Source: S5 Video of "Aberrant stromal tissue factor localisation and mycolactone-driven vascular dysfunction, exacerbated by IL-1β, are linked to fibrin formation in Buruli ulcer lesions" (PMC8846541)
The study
Buruli ulcer is a skin disease caused by Mycobacterium ulcerans and its toxin mycolactone. The authors examine vessels in patient skin biopsies and test how mycolactone and inflammatory stimuli affect cultured human endothelial cells, including their shape and the barrier they form.

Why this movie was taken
It is one of five matching time lapses of primary human dermal microvascular endothelial cells (HDMECs): untreated, DMSO (solvent), mycolactone, IL-1β and LPS. This one shows cells given 400 ng/mL lipopolysaccharide (LPS, from E. coli), an inflammatory stimulus used for comparison with mycolactone. Single panel, brightfield, no fluorescent marker, filmed in a 24-well plate with a microscope inside the incubator. The printed clock runs from 00min to 23h:45min. The caption gives 30 min intervals, but about 95 frames over that time suggests about 15 min per frame; this is unsure. A ruler in µm is printed at bottom left.

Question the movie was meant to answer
Does the appearance of the endothelial cells change over about 24 h with LPS, and if so, how and when?

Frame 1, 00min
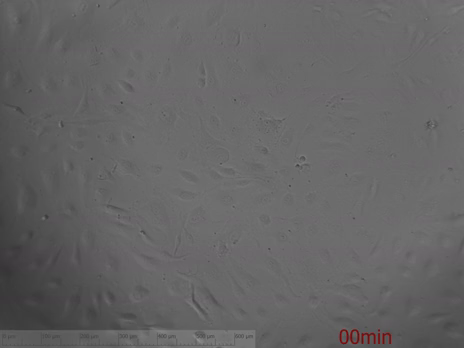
These primary dermal microvascular endothelial cells, taken from the lining of the skin's smallest vessels, are still flat and spread at the start of LPS exposure. Most show as thin sheets of cytoplasm around an oval nucleus, with slender, spindle-like cells among them, some aligned with their neighbours. A few small, rounded, refractile bodies and clumps are probably dying or loosely attached cells, or debris, and serve as a baseline for later loss.

In a resting vessel, such cells limit leakage by holding each other through VE-cadherin junctions, backed by cortical actin and anchored to matrix by integrins. The cells here appear close to a continuous layer, but unstained brightfield barely reveals thin margins, so neither sealed junctions nor small gaps can be judged, least of all toward the blurred lower-left edge.

In endothelium generally, LPS acts through TLR4–MD-2, helped by CD14, to activate NF-κB, inducing adhesion molecules and cytokines over hours; it can also raise actomyosin tension and loosen junctions. The movie tests whether this inflammatory signalling alone makes cells elongate, retract or detach over a day, for comparison with mycolactone, which blocks Sec61-dependent import of many secreted and membrane proteins into the ER. No response can be read from this single frame.

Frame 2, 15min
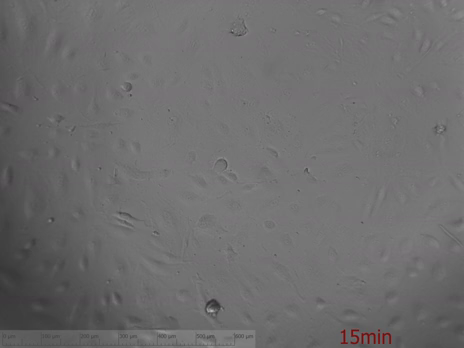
Most of the endothelial layer stays flat and spread, but a few individual cells have pulled in their edges and thickened. Near the lower edge a compact, strongly refractile cell, with bits of cytoplasm still trailing from it, sits where a slender dark spindle lay, and a spindle in the upper left seems to have been replaced by a small round body. Near the top edge a cell has drawn into a rough, granular body, and one at the centre is rounding. Two parallel spindles at lower left are shorter and plumper, one with a thin process that may be a retraction fibre. The field shifted by about 20 µm and focus changed, so matching cells is tentative.

Retraction this fast probably reflects actomyosin contraction and release of adhesions. Rounding for mitosis, ordinary migration or early death could all do it. The rough cell may be blebbing, but one frame cannot say whether that is reversible. In endothelium generally, LPS-induced gene expression takes longer, so these scattered changes are weak evidence for an LPS effect; handling before filming is another possible cause.

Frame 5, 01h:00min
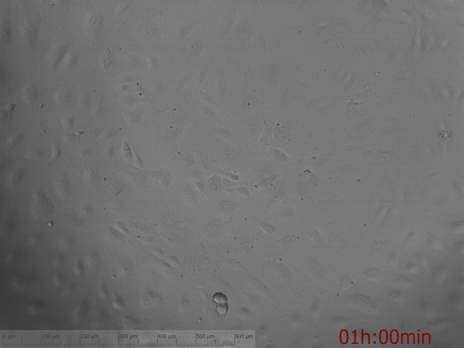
Some endothelial cells are dividing while the layer around them stays flat and attached. The compact cell near the lower edge became a smooth sphere by 30 min, held that shape through 45 min with a faint internal bar, probably chromosomes aligned at metaphase, and by 1 h had cleaved into two touching daughters. The retraction I left open was therefore mitotic rounding. In animal cells generally, rounding combines adhesion release, cortical actomyosin tension and osmotic swelling, making room for the spindle; a contractile ring then pinches the cell in two.

Toward the lower left, some 180 µm away, a small rounded pair at 45 min had flattened by 1 h, probably daughters re-forming integrin adhesions. The round cell in the upper left also gave way to a small pair that then spread, so it was probably dividing rather than dying. The rough cell near the top edge had flattened again by 30 min, so its ragged contraction was reversible and is no proof of death.

These cells probably committed to division before LPS could change much gene expression, so the divisions are no sign of an LPS effect. They do show the cells are viable and cycling, with no general retraction yet.

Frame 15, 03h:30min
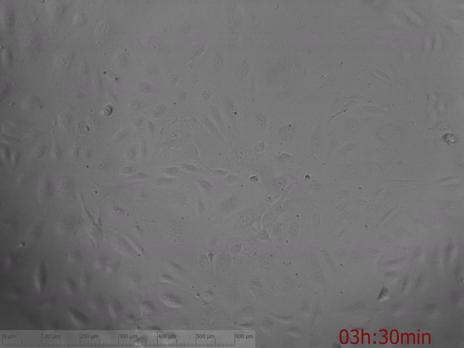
The endothelial cells keep dividing, respreading and moving within an attached layer, with no field-wide response to LPS. The two daughters near the lower edge lay side by side as elongated cells by 1 h 15 min, formed a thin cross at 1 h 45 min and had largely flattened by 2 h 15 min, so both probably reattached. A cell left of centre cleaves into a tight pair at 1 h 15 min, which respreads within about 15 min. Other cells near the top and right edges became smooth and round, then lost that shape within about half an hour, probably also mitoses, though I saw no cleavage in them.

From about 2 h 45 min, a cell toward the lower left drew out into a slender, branched form, and several central cells now have long, tapered processes. Such shapes probably reflect Rac-driven protrusion with Rho-driven tail retraction, as in ordinary migration; their small number makes LPS only one possible cause. In endothelium generally, NF-κB is active and E-selectin rising by 3 to 4 h, so inflammatory activation may be under way unseen. The rough, granular body near the right edge persists; it may be a dead cell, debris or a contracted living cell.

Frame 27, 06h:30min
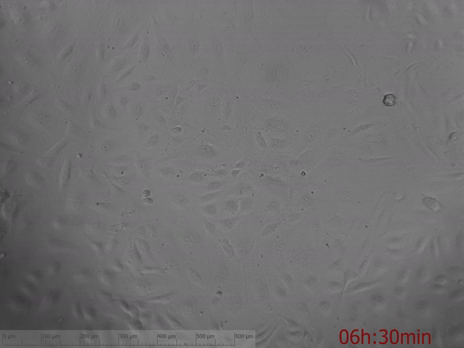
The endothelial cells go through a cluster of divisions between about 5 h and 6 h 30 min, while the layer stays attached and shows no general retraction. At least six cells form paired daughters. The clearest is a central cell that contracts at 5 h, is a smooth sphere with an internal bar at 5 h 30 min, probably its metaphase plate, is still round at 6 h, and is two side-by-side daughters by 6 h 15 min. Rounded cells to its left and right have already split by 5 h 45 min. Having rounded some 5 h after LPS, these cells were probably already in S or G2 when it was added. The clustering could reflect fresh medium or chance, but shows that inflammatory signalling has not blocked mitosis or respreading.

One cell in the upper right behaves differently: a flat cell becomes a ragged, granular patch at 6 h 15 min and a dense, rough body by 6 h 30 min. Blebbing, death-like contraction fits better than mitosis, but earlier a ragged cell respread, so it must be followed.

The slender lower-left cell shortened and compacted by 4 h 30 min; its fate is unclear, though the left dividing cell, trailing a long process, appears just above at 4 h 45 min. The granular body near the right edge became two refractile lobes at 4 h 15 min and then faded, so it may have divided rather than died.

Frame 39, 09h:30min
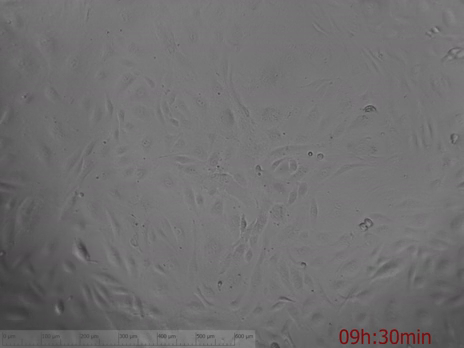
The endothelial layer is still renewing itself by division more than nine hours into LPS, while cells in the centre increasingly line up as narrow shapes. Three central cells that thicken by 8 h divide almost together: one is pinched in two at 8 h, the others at 8 h 15 min, and their daughters have mostly flattened by 8 h 30 min. Another central cell is compact, with a line across its middle at 9 h, and by 9 h 30 min two side-by-side cells have replaced it. A touching refractile pair to the right is probably another recent division.

Below the new daughters, slender cells now form a loose strand, and long spindles lie above them. One spindle in the strand narrows and condenses from 8 h 30 min into a small dark body, perhaps an early death. The alignment probably reflects migration with neighbours guiding one another through contacts and shared matrix. LPS-induced cytoskeletal remodelling could add to it, but the layer remains attached and elongation is not field-wide.

The dense body in the upper right shrank, stayed round until 8 h 15 min and was a crescent by 8 h 30 min without ever cleaving or respreading, so it is probably a dead cell.

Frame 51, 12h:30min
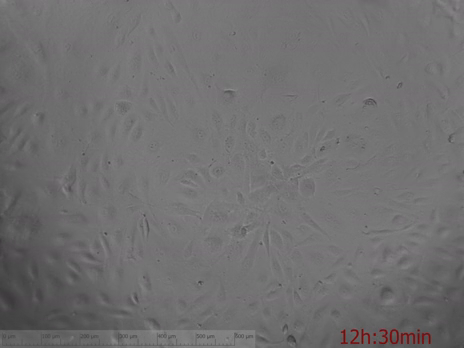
The endothelial cells in the centre have reorganised from a loose strand into a star-like group, with long tapered bodies fanning out from a crowded hub. The pattern emerges from about 11 h; at 11 h 30 min one cell on its right side forms a long, concave edge, still there at 12 h 15 min, with an oval cell filling the concavity by 12 h 30 min. Such arcs usually mark actomyosin tension between adhesion points, so the hub is probably pulling on neighbours and matrix while its cells keep rearranging. Above it, a thin, wavy cell shortens from 10 h to 12 h, probably drawing in its tail, while the flat cell beside it pulls back one margin. LPS-driven RhoA activity could contribute, but ordinary contact-guided migration would look similar, and gaps cannot be judged.

A left-of-centre cell rounds at 10 h 45 min and cleaves by 11 h, so division continues. In the upper left, a cell contracts into a dark, spiky body at 11 h 45 min yet is flat again by 12 h 30 min: ragged contraction can be reversed and does not by itself show death. The crescent body in the upper right persists and a small dense body sits at the hub's lower-left edge, both probably remains. Over twelve hours into LPS, there is no general detachment.

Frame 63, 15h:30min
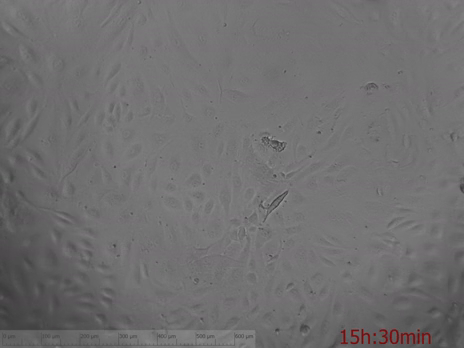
The endothelial layer stays attached and keeps remodelling, but two cells at the hub now look as if they are dying. A flat hub cell draws up into a ragged, granular mass at 15 h, is a ragged strip at 15 h 15 min and a thick, sharply outlined spindle by 15 h 30 min. The large, flat cell above the hub, its nucleus still visible at 15 h, is a dense body by 15 h 15 min and rough and irregular by 15 h 30 min. Such abrupt contraction suggests apoptosis, but ragged cells have respread before in this field, so only persistence will decide. Two such cells fit ordinary turnover as well as LPS stress.

Elsewhere change is reversible or productive. The upper-left cell that contracted at 11 h 45 min rounds up again by 14 h, splits into touching lobes at 14 h 30 min to 14 h 45 min, and leaves slender cells by 15 h 15 min, so it probably divided. The flat cell above the hub that had pulled back one margin has respread. The star has loosened, and a broad, thin cell below it has concave edges. Toward the lower left, a spindle thins to a long process, probably a retraction tail, beside a cell that appears to divide at 13 h 30 min. LPS has still not caused field-wide retraction.

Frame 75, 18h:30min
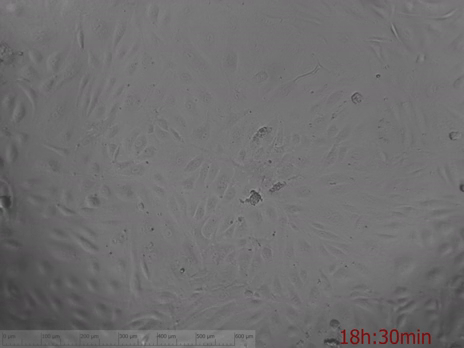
Death is now spreading to a few endothelial cells around the hub, while the surrounding layer stays attached. The thick spindle beside the star shortens by 16 h and is a rough, granular body by 16 h 30 min that never respreads. The cell that collapsed above the hub also persists as a dense body until 16 h 30 min, then loosens, probably by fragmenting. A third death is caught as it happens: a long, flat cell at the hub is still spread at 18 h, is a beaded, granular strand at 18 h 15 min and a dense, ragged body at 18 h 30 min. A pale, granular cluster below it, there since 17 h, breaks into small fragments over the same half hour. Contraction followed by fragmentation fits apoptosis best, but no marker confirms it, and crowding or local stress could contribute as well as LPS.

Neighbours left of the hub line up as slender, fanned cells from 16 h 30 min, then look broader by 18 h 30 min; they may be closing around the dying cells. Brief refractile pairs near the upper-right edge at 16 h 30 min and lower left at 17 h 30 min are probable divisions, so renewal and loss coexist.

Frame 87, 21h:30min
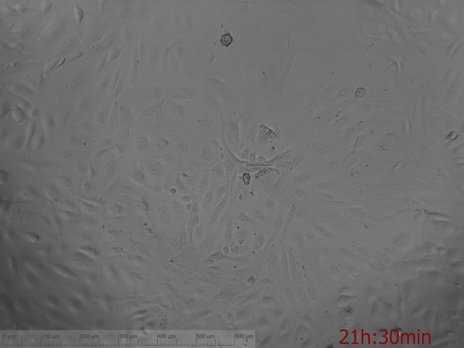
The endothelial cells around the hub have pulled themselves into a taut, concave band with branched, splayed ends, tightening from about 20 h and sharply drawn at 21 h 30 min. Aligned actomyosin bundles in cells joined end to end probably carry this tension. It may help close the space left by dying neighbours: the remains below the band have shifted a few tens of micrometres toward it, probably dragged by attached cells. One of these condensed from a ragged mass into a smooth oval by 19 h, shedding small fragments, consistent with late apoptotic shrinkage, though engulfment cannot be judged.

Near the top edge, an attached cell that was flat, with a dark nuclear region, through 21 h contracts by 21 h 15 min into a spiky body and is rounder by 21 h 30 min. It resembles the cells that died earlier, and it lies far from the hub, so death is probably not confined there; respreading cannot yet be excluded. Toward the lower left, a lobed refractile cell at 20 h has flattened by 21 h, probably after division. Nearly a day into LPS, tension and death remain limited to a few cells within an attached, still renewing layer; LPS may contribute, but crowding and turnover could suffice.

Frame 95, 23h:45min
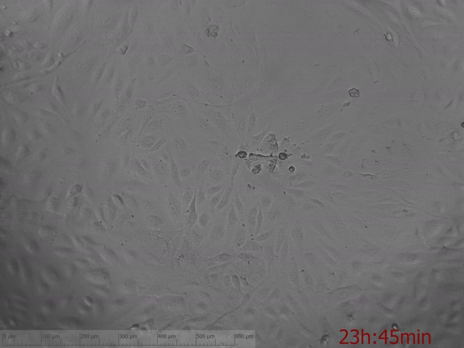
Death has now reached the endothelial cells of the taut hub itself. Their band still spans the hub at 21 h 45 min, but within 15 minutes, by 22 h, its ends have contracted into dense, ragged bodies, which are rounded by 22 h 30 min and joined by a thin strand that persists to 23 h 45 min amid small fragments. This fits apoptotic contraction, with the strand probably a residual process or retraction fibre. The earlier tautness I linked to closure may therefore have been partly retraction before death.

The round body near the top edge stays dense until 22 h 30 min, then turns pale and granular by 22 h 45 min without cleaving or respreading, so it is probably a dying cell losing membrane integrity.

Left of the hub, a large sphere with internal bars at 21 h 45 min has become two side-by-side daughters by 22 h, so division continues into the last hours. After nearly 24 h of LPS, the layer remains largely attached and spread, with scattered death but no general retraction. In the matching untreated field, too, flat cells collapse into dense bodies and a few such bodies are present at the end, so this death cannot be credited to LPS. Barrier leakiness remains unseen.

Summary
Dermal microvascular endothelial cells form a barrier by spreading on matrix and holding their neighbours through junctions, while actomyosin and adhesion turnover let them move and divide. In endothelium generally, LPS adds TLR4–NF-κB signalling and can raise contractility; neither is visible here.

Over 24 h the layer stayed largely attached and spread while its cells kept dividing and rearranging. One cell rounded and cleaved by 1 h; at least six formed paired daughters between 5 h and 6 h 30 min, three more central cells divided around 8 h, and divisions went on to 22 h. The centre grew visibly more crowded, from roughly 55 to 80 cell bodies in the same area, mostly in the first 12 h. Central cells lined up by 9 h 30 min and fanned out from a crowded hub by 12 h 30 min. A first cell probably died in the upper right from 6 h 15 min. From 15 h to 18 h 30 min several hub cells contracted into rough, persistent bodies, probably by apoptosis, and a cell near the top edge followed at 21 h 15 min. Cells at the hub formed a taut, branched band, sharp at 21 h 30 min, which collapsed by 22 h into dense bodies joined by a strand. Neighbours remained spread around them.

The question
The cells' appearance changes locally, with no uniform switch in shape: slender, aligned cells gather centrally from about 9 h 30 min, and most deaths come after 15 h. Comparing 3 h 30 min with 23 h 45 min shows this best, and most of the layer is still flat and attached at the end. General rounding or detachment is not seen.

The untreated and DMSO fields also stay attached, become more crowded and hold a few dense bodies late (about three and two, against four with LPS, in a central area). In the untreated field a flat cell collapses in the same way between 13 h and 14 h 30 min. LPS therefore has no clear effect on shape beyond control behaviour here; a small effect on alignment or death would need replicate fields. By contrast, the mycolactone file shows thin, retracted cells across the field, as published for HDMECs, where elongation starts after 8 h and reaches about half the cells by 24 h (PMC11801798). The file labelled IL-1β shows that same field, so no separate IL-1β comparison is possible. Unstained brightfield cannot reveal junction gaps or leakiness.

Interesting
Death clusters at the hub (18 h 30 min, 23 h 45 min), though two cells probably died elsewhere. Crowding, tension or signals from dying neighbours could make death local. I am fairly sure of the clustering in this field, but unsure of its cause or type. Caspase-3/7 and membrane-integrity dyes, with local density mapped across several LPS and untreated wells, would test it.

The taut band precedes collapse (21 h 30 min to 22 h). Tension might overload adhesions and provoke death, or already be part of dying. The sequence is clear; causality is a guess. Live actin and caspase reporters would give the order, and a ROCK inhibitor would test whether tension is needed.

Ragged contraction can be reversed. One cell was rough at 15 min and flat by 30 min; another was spiky at 11 h 45 min, flat by 12 h 30 min and probably divided by 15 h. These may be bouts of blebbing that healthy cells survive. The reversals are clear, their cause is not; calcium and myosin reporters with a caspase sensor would separate them from death.

Dead-looking cells persist. The upper-right body, dense from 6 h 30 min and crescent-shaped from 8 h 30 min, probably remains until 23 h 45 min. Neighbours may clear such remains slowly, or lack flow to wash them away. Annexin V with a pH-sensitive engulfment dye, under static and flow conditions, would distinguish these.

